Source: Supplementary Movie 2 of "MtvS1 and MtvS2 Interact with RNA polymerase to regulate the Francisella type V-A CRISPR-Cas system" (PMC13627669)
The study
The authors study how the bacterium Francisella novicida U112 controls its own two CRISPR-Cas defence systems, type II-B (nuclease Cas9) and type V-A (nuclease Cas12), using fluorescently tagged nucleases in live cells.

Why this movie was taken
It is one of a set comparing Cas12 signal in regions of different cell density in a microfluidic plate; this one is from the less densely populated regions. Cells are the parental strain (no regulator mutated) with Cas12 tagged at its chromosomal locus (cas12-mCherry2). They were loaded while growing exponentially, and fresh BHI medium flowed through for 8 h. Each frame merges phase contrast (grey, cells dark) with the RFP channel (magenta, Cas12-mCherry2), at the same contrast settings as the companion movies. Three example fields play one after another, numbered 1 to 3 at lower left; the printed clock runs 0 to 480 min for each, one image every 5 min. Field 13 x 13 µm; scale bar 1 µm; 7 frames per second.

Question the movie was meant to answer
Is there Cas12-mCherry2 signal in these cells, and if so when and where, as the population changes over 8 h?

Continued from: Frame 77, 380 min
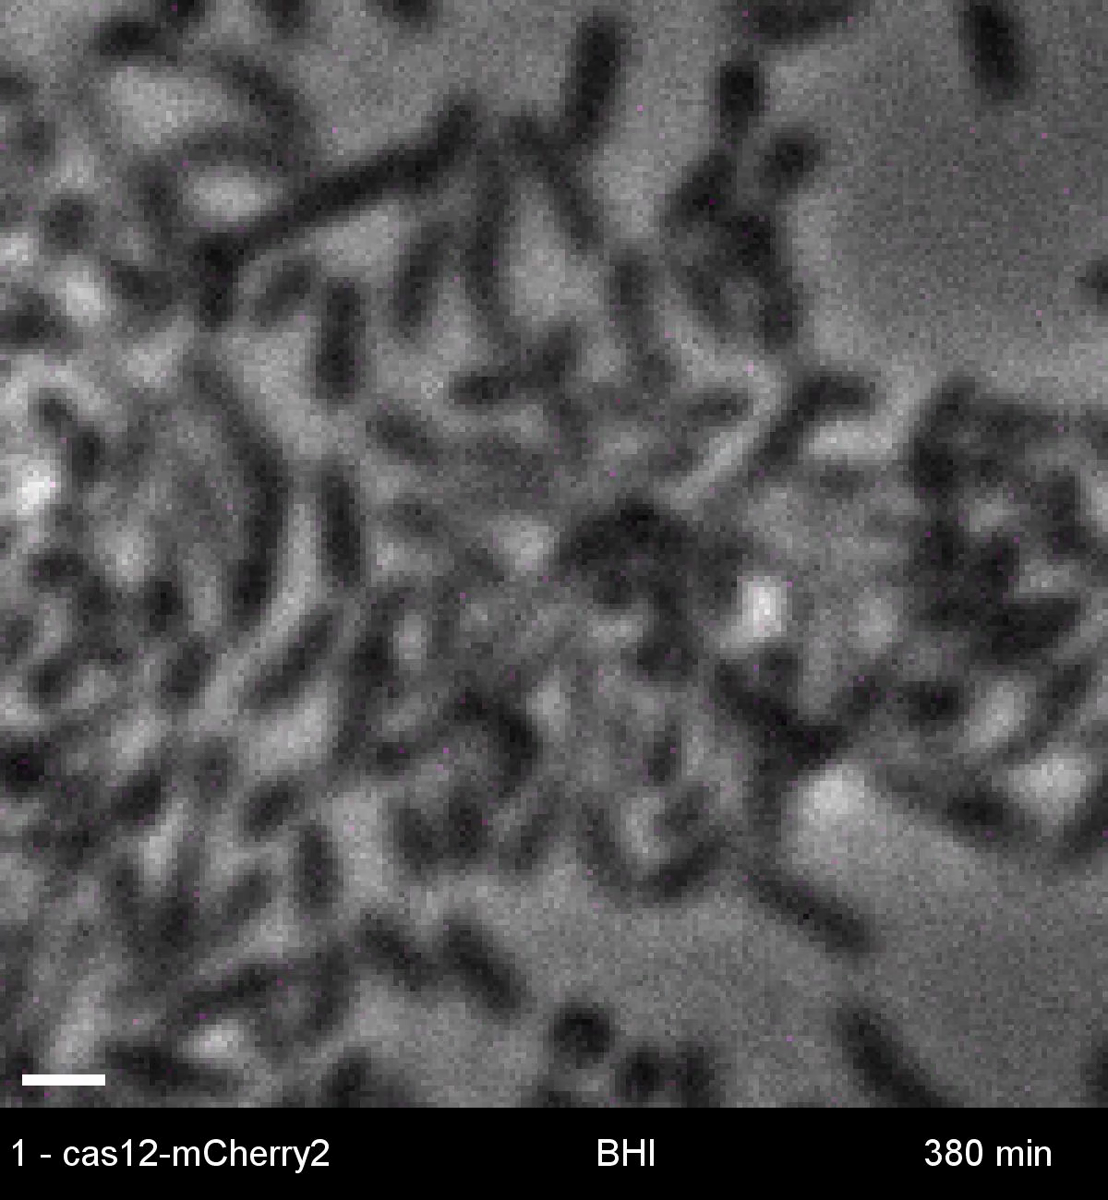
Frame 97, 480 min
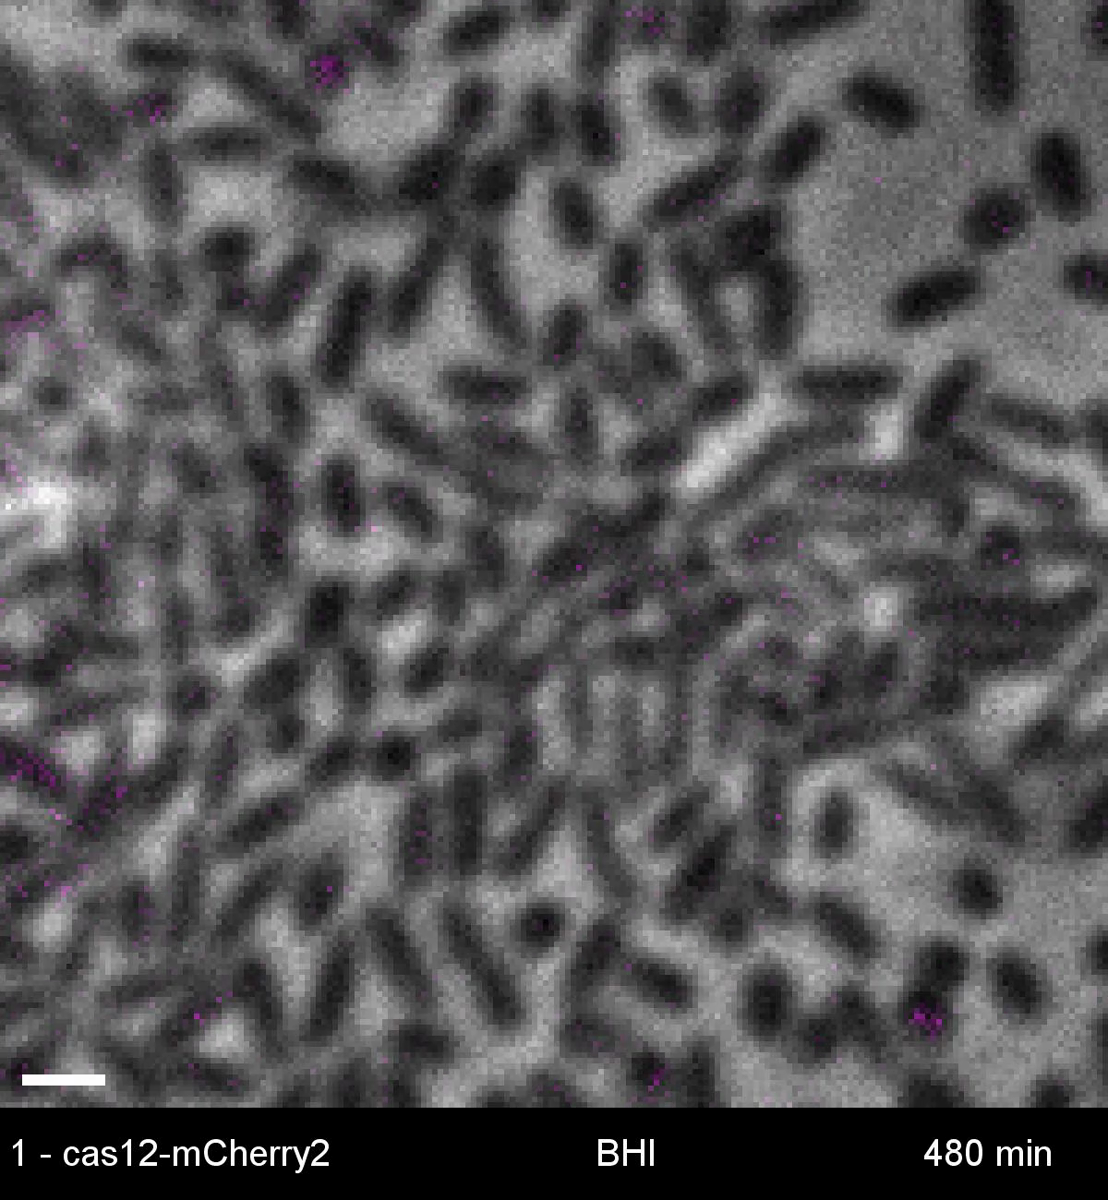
Growth all but stops in the now nearly confluent population, and a minority of cells then accumulates detectable Cas12. Rods that can be followed singly hardly lengthen between 380 and 480 min, whereas earlier they doubled in about an hour. Faint mCherry2 persists over one cell at the left margin from about 415 min, appears in a few others by 445 min and in a scattered minority by 480 min. It tracks cell bodies and recurs in the same cells while open medium stays nearly clear, unlike the earlier noise.

Much of the signal lies where this population meets its crowded neighbour, with weaker signal in the founder colony's centre. Isolated round cells also glow: one that settles by 430 min is faint at first and about four times brighter by 450 min, so it builds its pool in place. Another, at the upper edge, is already marked when it appears at 440 min. These may be rods seen end-on, but a companion movie shows spent medium stopping growth, rounding these rods up and switching on Cas12, so they could equally be cocci entering such a state.

The stall precedes the glow by some tens of minutes. It reduces dilution, but a several-fold rise within 20 min probably also needs new synthesis or maturing fluorophore, perhaps prompted by depletion or a density cue. Rods look sharper again in formerly pale areas, which favours optics over lysis.

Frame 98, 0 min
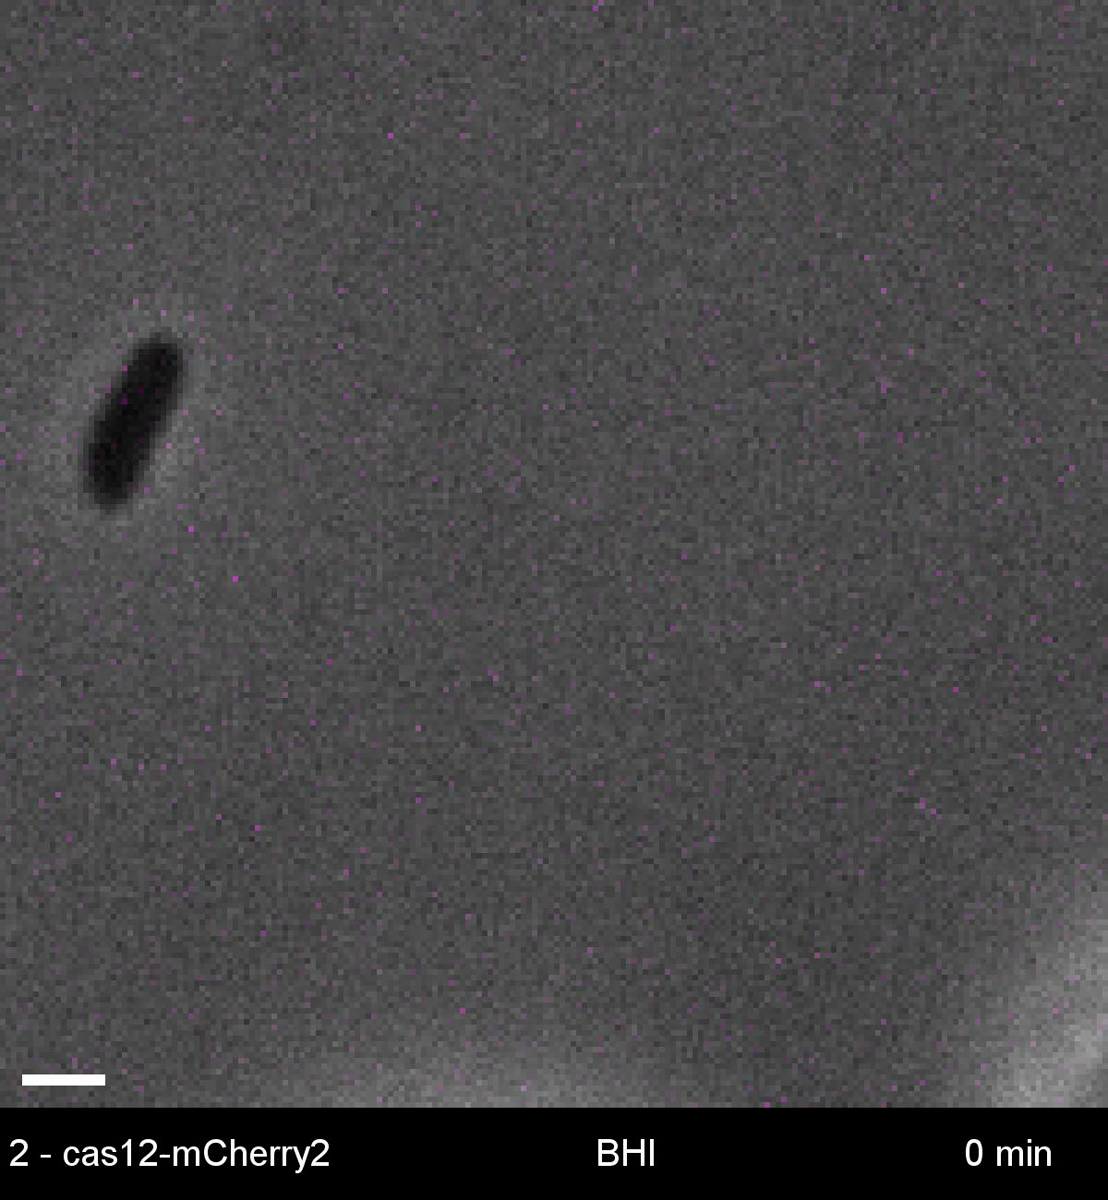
The movie now restarts with a second, independent population, so the apparent loss of the crowd is a change of field, not death or detachment. The system is back at its sparse starting state: one *Francisella* rod about 2.1 µm long lies alone in fresh BHI. Its length is near that of field 1's founder, which split by 30 min, so it may be fairly late in its cell cycle, although no clear constriction shows yet. Its dark, smooth outline suggests an intact cell.

Cas12-mCherry2 is again undetectable, with specks no denser over the cell than over empty medium. Two isolated exponential-phase cells thus start without a visible nuclease pool, as expected if fast growth keeps Cas12 low, though a basal level could escape detection.

This field can test the late, patchy signal seen in field 1. If slowing growth or local depletion drives it, onset should follow this colony's own filling; if time in the device matters more, signal should appear near 415 min regardless of density.

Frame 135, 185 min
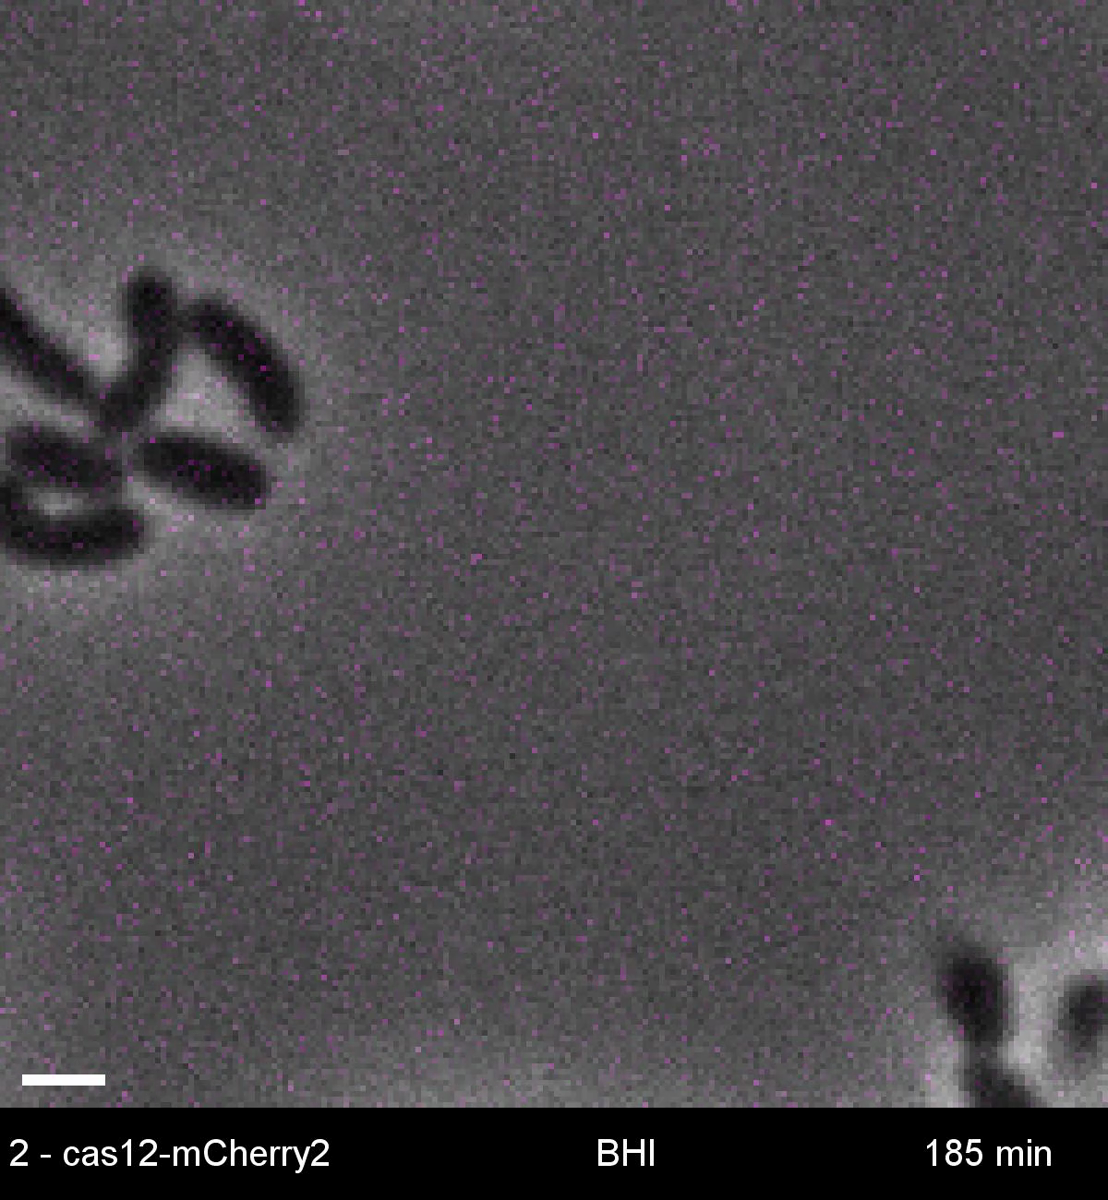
The second founder repeats the growth programme seen in field 1, building a microcolony in flowing BHI without accumulating detectable Cas12. The rod is deeply constricted by 30 min, leaves two elongating daughters joined end to end at 60 min, and yields four cells by 95 min, so doubling again takes about an hour. At least six rods are visible at 185 min, an undercount because the colony grows past the field's edge. The chain buckles into a zigzag and then a splayed cluster as growing cells push while remaining attached near their poles.

The outermost rod's far end blurs at 155 min, but by 165 min only a shorter, sharp rod remains; a tilted daughter may have detached, as suspected in field 1. Meanwhile, rods from a neighbouring group enter the opposite corner from 95 min, probably by growth.

Cas12-mCherry2 specks remain as common over medium as over cells. Like field 1 at this time, rapid division still outpaces any nuclease build-up, but this does not yet separate colony filling from elapsed time.

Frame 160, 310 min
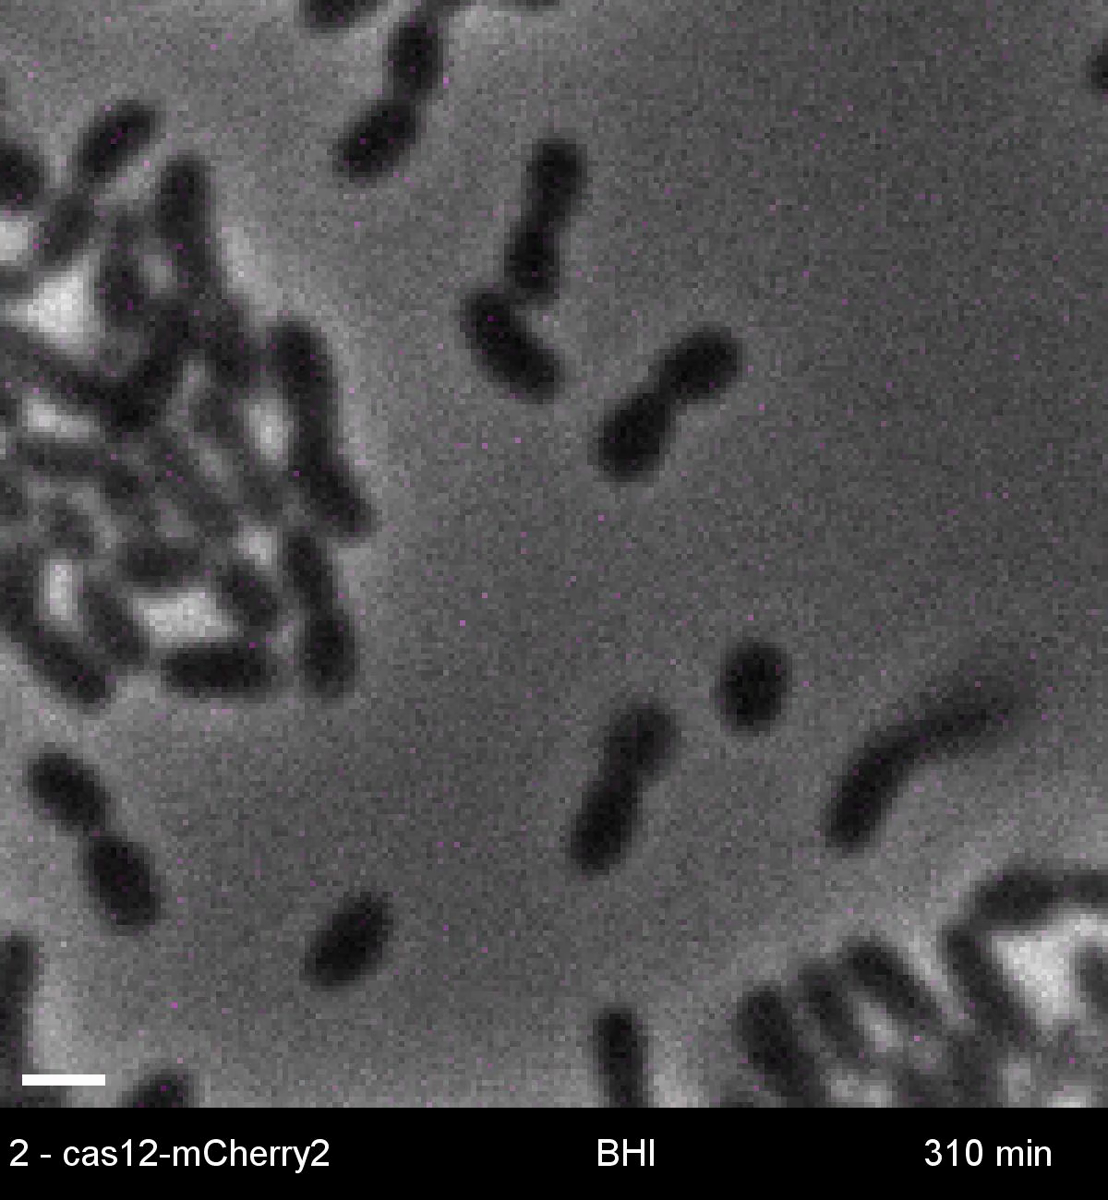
The second population is still in fast exponential growth and is now also recruiting cells from outside, while Cas12-mCherry2 stays undetectable. The founder colony goes from about six visible rods to more than twenty in 125 min, so doubling remains near an hour. Daughters fill the gap inside its splayed rim, turning the chain into a patch, and the neighbouring colony spreads inward with rods side by side.

From 205 min, short cells appear in bare areas, probably carried there by the flow. They settle and grow: one seen by 260 min lengthens from about 1.3 to 2.1 µm and constricts by 310 min, while another seen by 245 min is now a joined pair. A third keeps one end sharp as its other end extends out of focus, so it probably grows while anchored near one pole.

Specks become rarer despite many more cells, so they remain background. Neither packed cells nor isolated arrivals have built a visible Cas12 pool, consistent with field 1, where signal came later as growth slowed.

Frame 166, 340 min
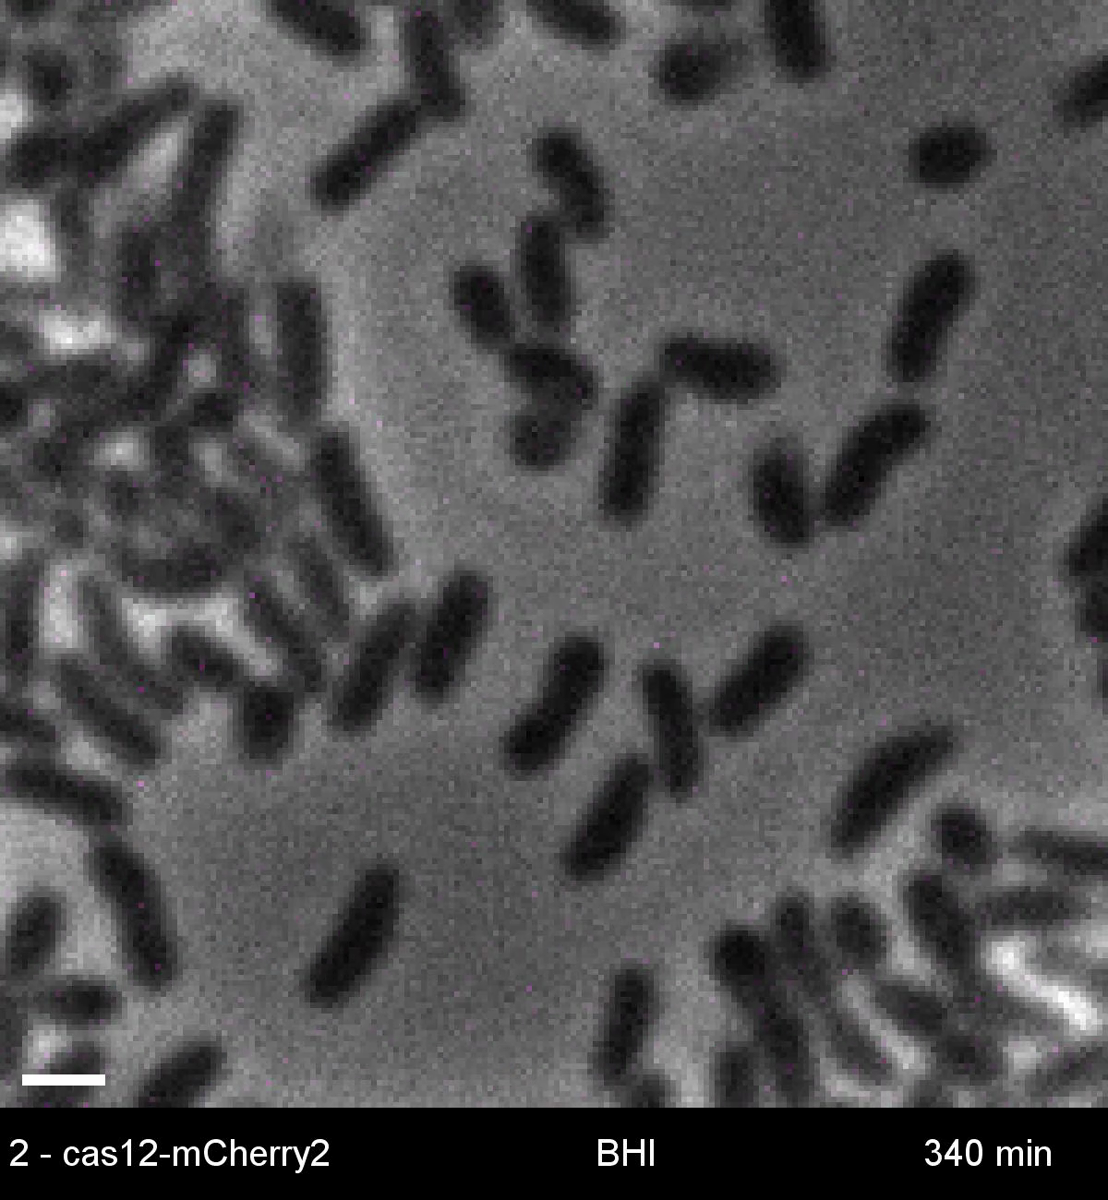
The second population now both sheds and gains cells while still growing fast, and none has visible Cas12. The long rod anchored near one pole keeps its out-of-focus end through 335 min, but by 340 min that end is gone and a sharp rod of about 1.8 µm remains. Its distal daughter has probably separated and washed away, the best support yet for the earlier idea that attached cells supply the drifting recruits.

Arrivals quicken: two short rods appear together by 320 min and others in most later steps. Some first look round and blurred, then sharpen into rods within 5–10 min, as if they land by one end and tip flat onto the surface.

Division continues, with constricted pairs hinging apart at their new poles. An isolated rod lengthens from about 1.4 to 1.9 µm, implying a doubling time still near an hour.

Cas12-mCherry2 specks remain scattered over cells and medium alike, so neither settling nor the packed founder colony has detectably raised the nuclease while growth stays rapid.

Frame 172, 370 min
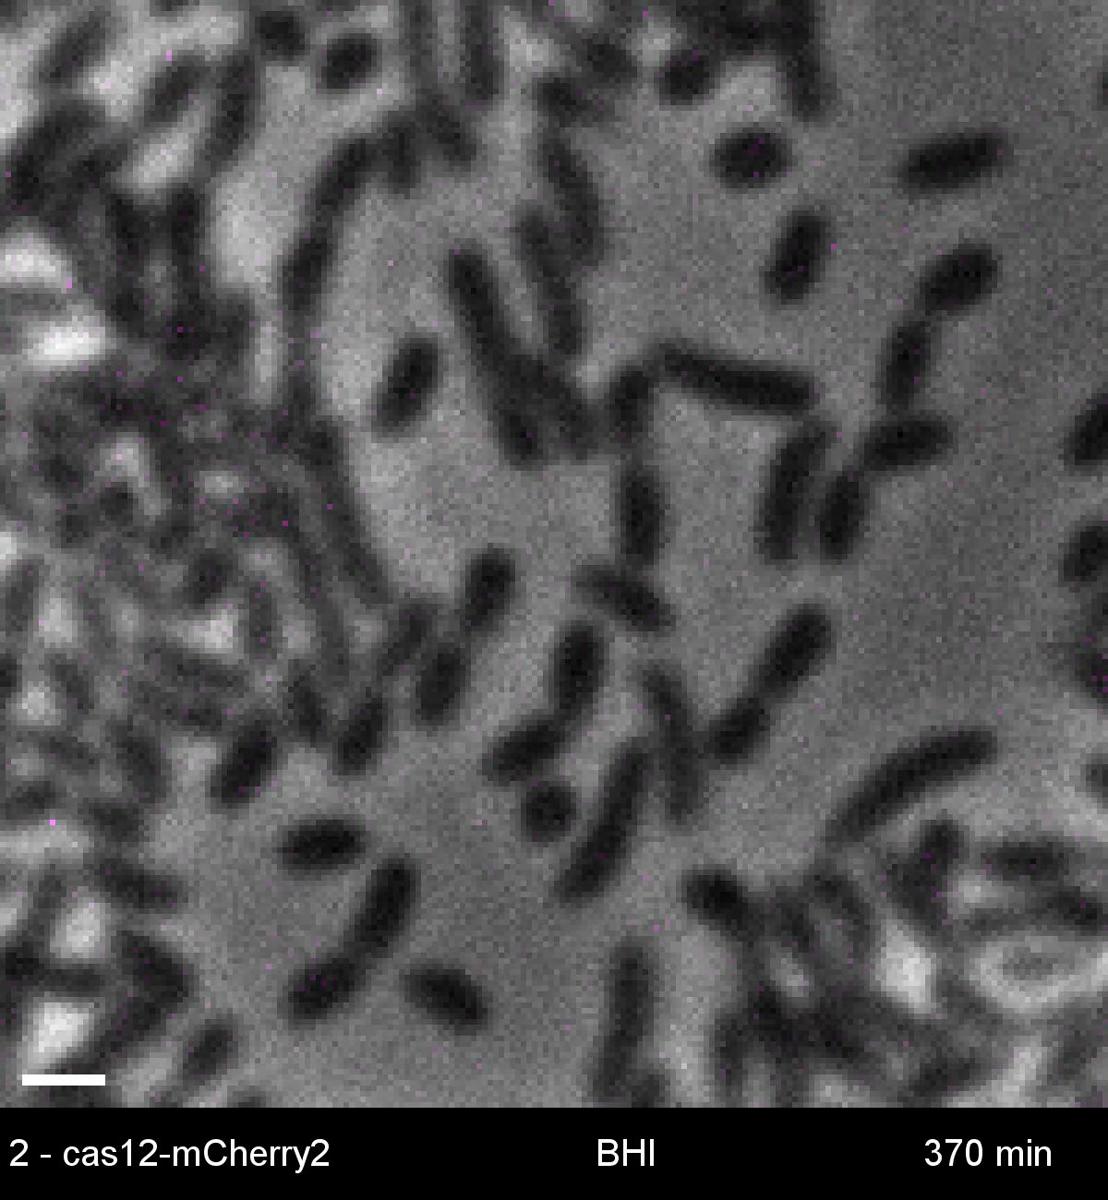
The second population keeps dividing in the flowing BHI, but its growth begins to slow, and still no cell has a visible Cas12 pool. Among the loosely packed rods at least four constrict and separate, mostly between 355 and 370 min, and their daughters hinge at the new poles into bent pairs. One rod still lengthens from about 1.4 to 2.0 µm without dividing, consistent with doubling near an hour, but the typical separate rod now lengthens at a pace that would double it in about 80–85 min, against about 55 min before. Because these rods still have open medium beside them, contact alone does not explain the slowing; depletion or accumulating waste is more likely, though not shown here. At the founder colony's edge, elongating rods meet end to end and form a continuous file by 365–370 min, probably as pressure from inside and contact with neighbours align them.

Recruitment continues: single short cells settle by 355 and 360 min, at least three more by 365, and another by 370. Most are about the length of newly divided cells, fitting release from nearby colonies.

Slightly more Cas12-mCherry2 specks fall over the packed interior, but they neither persist in one cell nor trace its body. Layering alone has therefore not raised Cas12 detectably, and colony filling and elapsed time remain unseparated.

